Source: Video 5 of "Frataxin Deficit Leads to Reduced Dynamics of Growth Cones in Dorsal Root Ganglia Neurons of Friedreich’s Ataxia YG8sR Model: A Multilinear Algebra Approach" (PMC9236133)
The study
The authors culture sensory neurons from the dorsal root ganglia of adult mice and film their growth cones, the motile structures at the tips of growing axons and neurites. They compare YG8sR mice, which lack mouse frataxin and carry a human frataxin transgene with about 250–300 GAA repeats (low frataxin), with Y47R controls, whose transgene has 9 repeats. They follow the growth cones by manual tracking and by computational shape analysis.

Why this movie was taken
It shows a living growth cone of a neuron from the second YG8sR mouse, 2 months old; companion movies show other YG8sR mice and controls. It is a single phase-contrast view with no fluorescent marker, so grey levels do not report any molecule. Neurons were grown on laminin-coated glass with NGF and GDNF for about 12–14 h before filming. The methods give a 40× objective and one image every 30 s for 1 h, which fits the 120 frames. No clock or scale bar is visible in the two frames seen.

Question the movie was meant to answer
How does the growth cone of a frataxin-deficient neuron change in shape, position and direction over time?

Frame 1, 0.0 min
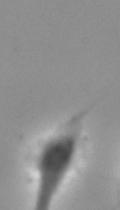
This is the tip of a regenerating adult sensory axon: a neurite shaft carrying microtubules and organelles ends in a growth cone, whose central domain collects that cargo and whose thin periphery is built from actin. In growth cones generally, actin polymerises at the leading edge and flows rearward under myosin pull. Integrin adhesions to laminin resist that flow, so the edge can advance and microtubules can follow, while NGF and GDNF signalling supports growth. All this consumes ATP, and frataxin is needed for mitochondrial iron–sulphur cluster assembly, so low frataxin could plausibly limit energy supply, disturb calcium or increase oxidative stress. The movie asks how such a cone moves and reshapes over an hour, though one cell cannot isolate the effect of genotype.

At the start the cone is compact and polarised. The shaft widens into a dense, club-shaped body, thick enough to be strongly phase-dark, probably packed with organelles. Ahead of it lies only a small, faint veil, drawn into one long, tapering process, probably a filopodium or actin-rich bundle, angled off the shaft's axis. No broad lamellipodium is evident, although very thin membrane could escape detection here. This shape could mean stalling, partial collapse or streamlined advance; a single frame cannot tell which.

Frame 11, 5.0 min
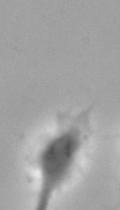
The growth cone is rebuilding its actin periphery, so the collapse reading weakens. The single leading process shortens or thins beyond detection, while a veil spreads around its base, first on the process side by about 2.5 min and then across the front by about 4 min. By 5 min the veil has two pointed corners with a shallow notch between them, so protrusion is no longer confined to one direction. Probably actin assembly has shifted from one bundle to a branched, Arp2/3-type network, while myosin-driven retrograde flow withdraws the old process.

The central domain barely advances: its front edges slightly into the base of the veil, and the neck behind it narrows, as in the consolidation step of axon growth. Its interior turns from uniformly dense to mottled with dark streaks, suggesting slight flattening or organelle rearrangement, though a focus change could contribute. The cone is thus remodelling and exploring more than translocating, with actin dynamics clearly active despite low frataxin.

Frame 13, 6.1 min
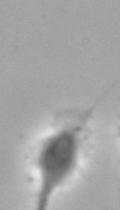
The growth cone is probing forward again while its central domain stays put. The process-side corner of the veil sends out a thin, straight process, already longer at 5.5 min and by 6.1 min extended by at least a central-domain width, almost to the edge of view. This is probably a filopodium, driven by formin- or Ena/VASP-assisted actin polymerisation at its tip. It points roughly along the original process, so the cone may be reusing a surviving actin bundle or adhesion site, though a passing bias in signalling would look the same. Meanwhile the veil fills the notch between its corners and forms a broader front, so sheet-like and bundled actin protrusions now coexist.

The central domain does not follow yet: its tip rounds, but its front edge holds the ground it had at 5 min. Its dark streaks give way to a paler oval patch, perhaps a vacuole or shifted organelles, or focus. A small dark body now lies just ahead of it, possibly an organelle entering the veil or a small ruffle.

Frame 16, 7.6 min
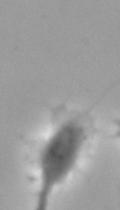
The growth cone now moves from probing to advancing: its central domain pushes into the ground the veil had explored. By 6.6 min its front extends toward the base of the long process, and by 7.1 min it has gained about a fifth of a central-domain width. By 7.6 min the whole body is longer and leans along that process. Probably microtubules and organelles are entering along the stabilised actin side, as in engorgement. This supports the process as a steering cue, although body contraction or shape change alone could contribute.

The veil meanwhile loses ground. Its front becomes concave, then breaks up, leaving a small peak on the far side, and the thickened base of the process thins. Local retrograde flow probably now outpaces assembly there. The process itself persists to the edge of view along an unchanged line, so it may be adherent.

The small dark body is no longer distinct by 6.6 min, probably overtaken by the central domain. Separately, a pointed structure enters beside the cone, possibly another neurite, with no clear contact yet.

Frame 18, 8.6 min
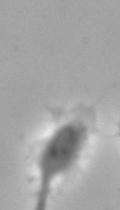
The growth cone now consolidates behind and rebuilds its veil in front. The front of the central domain holds nearly all the ground it gained, its process-side shoulder filling out slightly, while the rear flank draws forward, mostly by 8.1 min, leaving a longer stretch of narrow neck. Probably actomyosin contraction and microtubule bundling are turning the cone's rear into neurite shaft. The body shortens as a result, so this is the rear catching up rather than new advance.

Actin protrusion recovers as two separate lobes, distinct by 8.1 min: one around the base of the long process, the other on the far side, with a pointed corner by 8.6 min. The loss of veil noted at 7.6 min was therefore temporary. The long process, still clear at 8.1 min, thins by 8.6 min to a faint line that still follows the same course, probably because it has fewer filaments or lies slightly out of focus. It has therefore outlasted the veil's loss and recovery, as an anchored actin bundle would.

The neighbouring structure recedes; a faint thread bridges toward it at 8.1 min, but contact remains uncertain.

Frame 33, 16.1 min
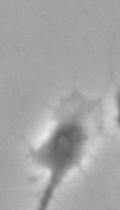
The growth cone now widens its search instead of advancing. The two veil lobes join into one front by about 11 min and form a scalloped fan with several points by 12.1 min, reaching further ahead by 16.1 min. Probably branched actin fills the sheet while short bundles support its points. The long process thickens along its old line from 9.1 min, and the central domain briefly tapers toward its base at 10.6 min; it is then lost as the fan forms. Having kept one course for about 5 min, it was a persistent actin bundle, but the cone did not follow it for long.

A second protrusion grows from the rear flank, opposite the neighbouring structure: a slight bulge by about 10.5 min, pointed by 13.6 min, broad-based and dense by 16.1 min. Cytoplasm has probably entered it, making it a side anchor or possible nascent branch. The neck shifts the other way, perhaps under altered tension.

The central domain's front tapers into the veil around 13.6–15.1 min, then rounds back, with almost no net gain. The neighbour, probably another neurite or growth cone, moves closer and bears a long thin process; contact is unresolved.

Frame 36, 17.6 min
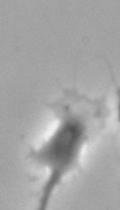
The growth cone is reorganising its leading edge within about a minute, while its central domain makes only a small forward push. The scalloped veil smooths into a nearly straight, dense rim by 16.6 min, bows forward into an arch by 17.1 min, then breaks into an irregular front with a sideways spike by 17.6 min. Probably the edge is ruffling: assembly thickens or lifts the rim, then adhesion or protrusion becomes uneven. A very fine filopodium extends ahead from the front, clear from 16.6 min, roughly along the shaft's axis.

The central domain leans slightly toward the neighbour: the flank opposite draws in, while the front tapers a little forward and shifts to the neighbour's side. Dense material gathers there, probably organelles or local thickening. A small dark body appears just ahead at 17.6 min, perhaps an organelle or ruffle. The rear side protrusion persists, favouring an adherent anchor over a passing bulge.

Toward the neighbour, the veil develops a dense patch from 17.1 min, and the neighbour's thin process swings toward the cone's forward path. Contact remains unproven.

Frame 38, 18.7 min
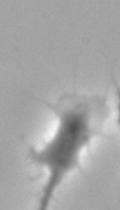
The growth cone now moves from edge remodelling to advance: the central domain lengthens into its veil while the neck stays almost fixed, so this is front extension rather than movement of the whole cone. Its front gains most of the ground by 18.2 min and only a little more by 18.7 min, as the veil's outer rim gives up slightly. Microtubules and organelles are probably entering actin-rich territory already held, as in engorgement. The pale oval patch gives way to a dense spot near the front, perhaps regrouped organelles or local thickening. The small body ahead disappears as the front comes closer.

The veil's irregular edge becomes a peaked arch, then a flatter, fainter front, and the dense patch toward the neighbour disperses, fitting a transient ruffle. The sideways spike gives way to a longer, forward-angled process, while the axial filopodium persists. The rear side protrusion narrows and hooks forward, consistent with an arm under tension. The neighbour's process swings back and looks shorter, weakening the case for contact.

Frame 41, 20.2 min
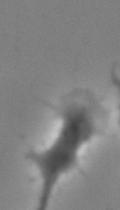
The growth cone keeps extending its front but stretches instead of moving as a whole. The central domain gains a little more ground and broadens toward the neighbour, while its middle narrows into a waist between front and rear lobes. The rear tapers back into a thicker upper neck, clear by 19.7 min. Cargo is probably still entering the front while some cytoplasm spreads back into the neck, or arriving shaft material accumulates there; either way, the rear is not consolidating as it did at 8.6 min. The compact dense spot near the front spreads into a streak, fitting organelle rearrangement, although overall image darkening makes density unreliable.

The veil breaks its flat front into small peaks, then rebuilds as a rounded arch further ahead by 20.2 min, so actin protrusion is again concentrated near the axis. The axial filopodium is strongest at 19.7 min and then fades to a trace on the same line, so it has probably thinned rather than retracted. The rear side arm thins but persists, still favouring adhesion. The neighbour advances with a thick, hooked tip, without demonstrated contact.

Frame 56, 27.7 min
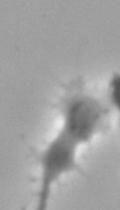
The growth cone divides its bulk into two lobes: the front spreads over explored ground while the rear stays near the neck, so it is still stretching rather than translocating. The front lobe broadens toward the neighbour by 22.7 min as the waist tightens, narrowest around 24.2 min. Cargo is probably entering the front while cortical actomyosin, or simply tension, constricts the middle. The waist then widens again by 27.7 min, so the constriction is reversible and some cytoplasm has probably refilled it.

At 21.7 min a thin process spans the gap from the front lobe's shoulder to the neighbour's hooked tip, and it is gone by about 25 min. This could be brief filopodial contact, though overlap in projection would look the same; neither cone collapses afterwards.

The axial filopodium keeps its line, clearer from 22.2 to 27.2 min, and the central domain tapers toward its base by 25.2 min, fitting guidance along an actin bundle. The front then rounds back slightly into an oval with a paler interior. By 27.7 min the filopodium is faint and only a small, ragged veil remains, so advance is modest and probably pausing.

The broad rear arm withdraws by 22.7 min, leaving fine threads, probably retraction fibres; it was not a lasting anchor or branch. The neighbour's dense body draws near.

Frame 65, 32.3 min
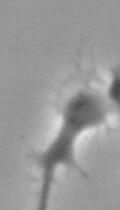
The growth cone now switches from stretching to consolidating: its rear lobe slims and becomes neurite while the front lobe takes up the bulk. The rear flanks draw forward by about 29–30 min, lengthening the narrow neck, and the two-lobed outline becomes a dense front on a tapering stalk. Cytoplasm and organelles have probably moved forward as microtubules bundle and the rear cortex contracts.

The front lobe swells toward the neighbour, most strongly at 30.8–31.3 min, then rounds back partly by 32.3 min, with only a small forward gain. This could be attraction or simply uneven adhesion; a gap to the neighbour's dense body still seems to remain.

Ahead, the axial filopodium is clear again at 28.2 min on its old line, above an arched veil, and its base thickens toward the central domain by 30.3 min. By 32.3 min two fine, roughly parallel filopodia extend forward, so the pause I suggested did not last at the actin edge. A rear process on the neighbour's side grows longer and straighter, perhaps a new filopodium or a tensed adhesion.

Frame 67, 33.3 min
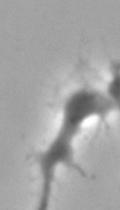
The growth cone now turns toward its neighbour, so side-directed protrusion takes over from forward probing. The front lobe begins to bulge that way by 32.8 min, and by 33.3 min it has drawn out into a curved arm ending at, or just below, the neighbour's dense body. The arm is paler than the lobe behind it, so it is probably a thin, actin-rich lamella that organelles and microtubules have not yet filled. Its rear edge forms a smooth concave arc, fitting cortical tension between adhesion sites, and a short new process points rearward from it.

The two axial filopodia fade by 33.3 min, leaving a ragged patch ahead, probably through retraction, though faintness could hide them. The waist slims while the rear lobe and its side process stay put, so the cone is bending rather than translocating. The gap I noted at 32.3 min has nearly closed; adhesion-mediated attraction is plausible, but overlap cannot be separated from true contact.

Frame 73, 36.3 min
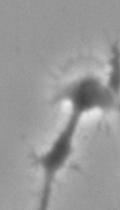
The growth cone now stops committing to one side and spreads both ways, while the segment behind its front lobe turns into shaft. A wing starts opposite the neighbour by 34.8 min and tapers outward by 36.3 min, giving the front an umbrella shape. The neighbour-side arm darkens as thicker cytoplasm fills it, then ends bluntly, slightly drawn back, while the neighbour's dense body elongates and shifts forward. A lasting turn or firm attachment therefore looks less likely.

The waist thins steadily into a narrow stalk as the front lobe moves modestly forward and the rear lobe stays put as a spindle. Probably microtubules bundle under cortical contraction, leaving trapped cytoplasm as a varicosity-like swelling; tension from the advancing front could do the same. The rear neighbour-side process withdraws to a faint remnant, and fine threads below the arm are probably retraction fibres.

Ahead, a faint arched veil with short spikes forms, and a central peak at 35.8 min precedes a rounded forward bulge, consistent with renewed actin-led advance.

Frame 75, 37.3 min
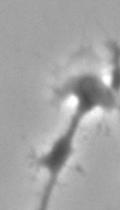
The growth cone flattens and spreads at its front while the shaft behind it straightens, probably because the front is pulling on it. The front lobe edges forward, and the wing opposite the neighbour thickens and lifts into a blunter, forward-set arm with a ragged tip. By 37.3 min the lobe is paler and its densest material sits near the stalk. Probably cytoplasm is thinning into spreading lamella while organelles stay near the entry point, although brightness shifts between frames make density unreliable.

Ahead, the veil's faint rim rises into a peaked arch beyond its 36.3 min position, so actin protrusion still leads the body. The stalk, rear spindle and neck shift slightly toward the neighbour's side, and the remnant of the rear process there shrinks to an isolated-looking spot. This fits tension along the shaft with weakening rear adhesions.

The neighbour-side arm holds its reach as the neighbour's dense body draws slightly away and its tip hooks over. The cone is not visibly dragged along, which gives no support for firm attachment.

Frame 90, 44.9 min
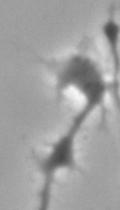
The growth cone advances in two steps while keeping a narrow link beside its neighbour. Its front gains about a third of a starting central-domain width between 38.3 and 40.3 min, holds there for about 3 min, and gains as much again from 43.4 to 44.9 min. The front lobe becomes a dome that curves away from the neighbour as the opposite wing first hooks rearward and then draws in. The neighbour-side arm shrinks from about 39.8 min, leaving by about 42.4 min a thin strand that spans to the neighbour's shaft. Cytoplasm has probably shifted from the side arms into the axial front, where a fine process and small veil still probe ahead.

The neighbour is now clearly another advancing growth cone: its dense tip passes ahead, leaving a thin shaft. The lobe's base and stalk shift toward that shaft, so a tether under tension is more plausible than I suggested at 37.3 min, although overlap or substrate adhesion could explain it. A thin rearward process near the lobe's base is probably a retraction fibre.

The rear swelling stays put but becomes triangular with fine corner processes, favouring persistent local adhesions rather than completed consolidation into shaft.

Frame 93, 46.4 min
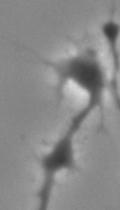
The growth cone pauses its advance and compacts, while the base of its front lobe becomes stalk. The dome's front edge draws back slightly, its side opposite the neighbour recedes, and the broad base beside the neighbour slims steadily from 45.4 min. Cytoplasm and organelles are probably gathering in the lobe's forward, neighbour-side part under cortical contraction, as microtubules bundle behind. The lobe darkens too, fitting a thicker body, though the whole image dims.

Actin exploration continues: a long, fine process, probably a filopodium, becomes clearer and longer from the far-side shoulder, pointing away from the neighbour. The faint veil ahead breaks up, and a small dense knob stands at the front by 46.4 min, perhaps a ruffle or an organelle.

The strand to the neighbour's shaft pales by 45.4 min and then holds steady, leaving a dark spot on that shaft, and the cone does not recoil. The link is therefore probably thinner and bears little load, which weakens the taut tether I favoured at 44.9 min. The rearward fibre persists, and the rear swelling stays put.

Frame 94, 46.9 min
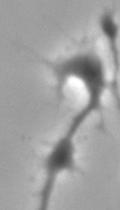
The growth cone breaks its brief pause by spreading sideways, so its compact dome becomes a crescent arching away from the neighbour. The far-side shoulder fills out toward the base of the long filopodium, while the rear edge beneath it draws forward into a deeper concave arc. Cytoplasm is probably flowing into this shoulder as cortical tension pulls in the edge between adhesions. The densest material stays on the neighbour's side, above the stalk, so organelles have not clearly followed and this is not yet a committed turn. The filopodium looks fainter, though the image also brightens.

The front edge moves slightly forward and the small knob is no longer distinct, fitting a ruffle or organelle overtaken by the lobe. The rear swelling loses its sharp far-side corner and slims, which weakens the persistent adhesion I proposed there and suggests consolidation is resuming. A faint strand to the neighbour's shaft remains, even as the neighbour's tip elongates ahead.

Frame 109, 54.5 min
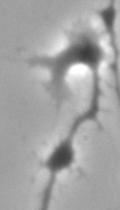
The growth cone advances unevenly and begins to split its leading edge, leaving a new stretch of shaft behind. A short frontal process at 48.4 min becomes a peak by 48.9 min, draws back partly, and the front then stalls until about 51.4 min before moving forward as a rounded lobe. The lobe's broad base narrows to a slender stalk by 53.4 min, while its dense material shifts forward beside the neighbour. Probably organelles follow the advancing domain as microtubules bundle behind it.

On the far side, the shoulder grows into a thicker arm roughly along the old filopodium's line, and a second process broadens rearward from it into a faint veil by 54.5 min. The arm remains paler than the dense lobe, so this is exploration, not yet a branch or committed turn.

The stalk bends more sharply where the rearward fibres leave it, fitting a local adhesion under tension. The strand to the neighbour, with the dark spot at its far end, moves forward beside the lobe from about 48 min and is lost by 50.9 min without recoil. This looks more like a mobile, weakly loaded contact than a fixed tether. The rear swelling became triangular again by 48.4 min before rounding, so its earlier slimming was not lasting consolidation.

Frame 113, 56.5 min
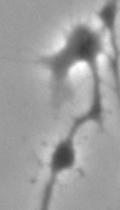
The growth cone now favours forward advance over its far-side exploration, with front protrusion followed by filling. A pale bulge spreads ahead of the dense lobe by 55.0 min, then darkens into a thick, rounded dome by 56.5 min as the densest material moves forward into it. Actin probably opened this territory, and organelles and microtubules followed, as in engorgement, although thickening could also darken it. On the neighbour's side the lobe's base draws in to form more stalk, and a brief point toward the neighbour's shaft is withdrawn.

The far-side arm shortens, but its base thickens and a long, fine filopodium extends outward from its tip by 56.0 min. The rearward veil persists, broad and faint, so a branch remains uncommitted.

The stalk's bend thickens into a triangle and its rearward fibres shorten, fitting a loaded adhesion with local cytoplasm accumulation. The rear swelling loses its far-side corner and rounds up, probably as an adhesion there releases; it remains a swelling, not finished shaft.

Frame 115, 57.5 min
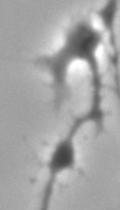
The growth cone keeps consolidating behind a slowly advancing front. The lobe's front edges ahead only slightly, while its base draws forward on both sides of the stalk, most clearly beside the neighbour by 57.5 min, adding new shaft. The densest material becomes an oblique streak toward the neighbour-side shoulder, where a blunt corner forms. Organelles are probably still following the forward route and avoiding the far-side arm, which pales and frays at its tip.

The rearward veil narrows into a tapering process that reaches further back at 57.0 min, then fades at its end. Its sheet is probably being withdrawn around a remaining bundle, so a branch looks less likely.

Just ahead of the bend, the stalk thickens by 57.0 min and then looks beaded, perhaps as cytoplasm accumulated there passes forward. The bend's rearward fibres lengthen again and the rear swelling regains its far-side corner, so the adhesion release I proposed at 56.5 min was at most partial.

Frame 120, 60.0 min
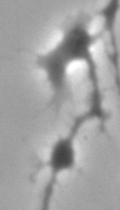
The growth cone reverses its forward bias and shifts bulk into its far-side arm. That arm briefly puts out a rounded veil at 58.0 min, then becomes a broad, dense triangle by 59.0 min, and its rearward process thickens at the base while its end frays into fine extensions. Actin probably opened this ground first, with cytoplasm and perhaps organelles following. This corrects my 57.5 min view that cargo was avoiding the arm and that a branch was becoming less likely, although a turn or branch is still uncommitted.

Meanwhile the front lobe narrows and its dense edge draws back slightly, leaving a faint veil ahead. The neighbour-side shoulder withdraws too, leaving a thin strand toward the neighbour, probably a retraction fibre, with contact unproven. The upper stalk slims and tilts toward the far side, while thick material remains just ahead of the bend. The rear swelling rounds again but does not become shaft.

Over the hour the cone made net progress through repeated probing, filling and partial consolidation, but one cell cannot show what frataxin loss contributes.

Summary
A growth cone advances when actin protrudes its edge, adhesions to laminin hold that ground, and microtubules and organelles fill it while the rear becomes shaft. Phase contrast shows only the resulting shapes, so these mechanisms are inferred.

The cone began as a compact club with one long process. It rebuilt a veil by 5 min, made a small advance around 7.1 min, then spread into a scalloped fan by 16.1 min. From about 18.2 min its front pushed forward while its rear stayed, and by 27.7 min its bulk was divided between two lobes. It bulged toward a neighbouring growth cone at 33.3 min, then spread both ways by 36.3 min as the segment between the lobes thinned to a stalk. It advanced away from the neighbour in two steps by 44.9 min, paused at 46.4 min, stalled again around 50 min, and advanced by 56.5 min. By 60 min bulk had entered a far-side arm, while the rear lobe remained behind as a swelling.

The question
The movie answers partly. It clearly shows how this cone changed. Shape went from compact (0 min) to fan-like (16.1 min), two-lobed (27.7 min), crescent-like (46.9 min) and broad with a dense arm (60.0 min). Position changed in steps: the front gained about four starting central-domain widths, with pauses and brief withdrawals, but no scale bar gives a speed. Direction wavered, toward the neighbour at 33.3 min, away by 44.9–46.9 min, and undecided at 60.0 min. The cone can therefore protrude, fill and build shaft despite its genotype. In fixed cultures from the related YG8R mouse, growth cones were fewer and smaller than in controls (PMC7090085). Whether this cone's pauses or turns reflect low frataxin needs many cones and Y47R controls.

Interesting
The rear lobe stays almost in place after about 20 min and is a dense, rounded swelling at 60.0 min. Frataxin-deficient sensory neurons from old YG8R mice form axonal spheroids that retain mitochondria (PMC5583981), so stalled transport is possible. But the first Y47R control cone leaves a similar stationary swelling behind its advancing front, which makes cytoplasm left during stretching the simpler reading and a frataxin effect doubtful. Live mitochondrial dyes in swellings of both genotypes would test this.

The stalk bends sharply where rearward fibres leave it (54.5–60.0 min). This could be an adhesion bearing load and steering the shaft; I am moderately confident. Paxillin imaging or interference reflection would look for adhesion there, and laser-cutting the fibres should release the bend.

A thin process spans the gap to the neighbour at 21.7–24.7 min, and a strand reaches its shaft from about 42.4 to 50.4 min. Neither cone collapses, and contact cannot be separated from overlap; membrane labels would resolve it. The compact neighbour gains more ground between 32.3 and 46.4 min, but from 48.4 to 55.5 min this cone gains more. In this pair, then, compactness does not predict speed. In Aplysia, large growth cones advance slowly, but size does not predict speed among small ones (PMC4870373). Tracking area against speed in many cones would test it.

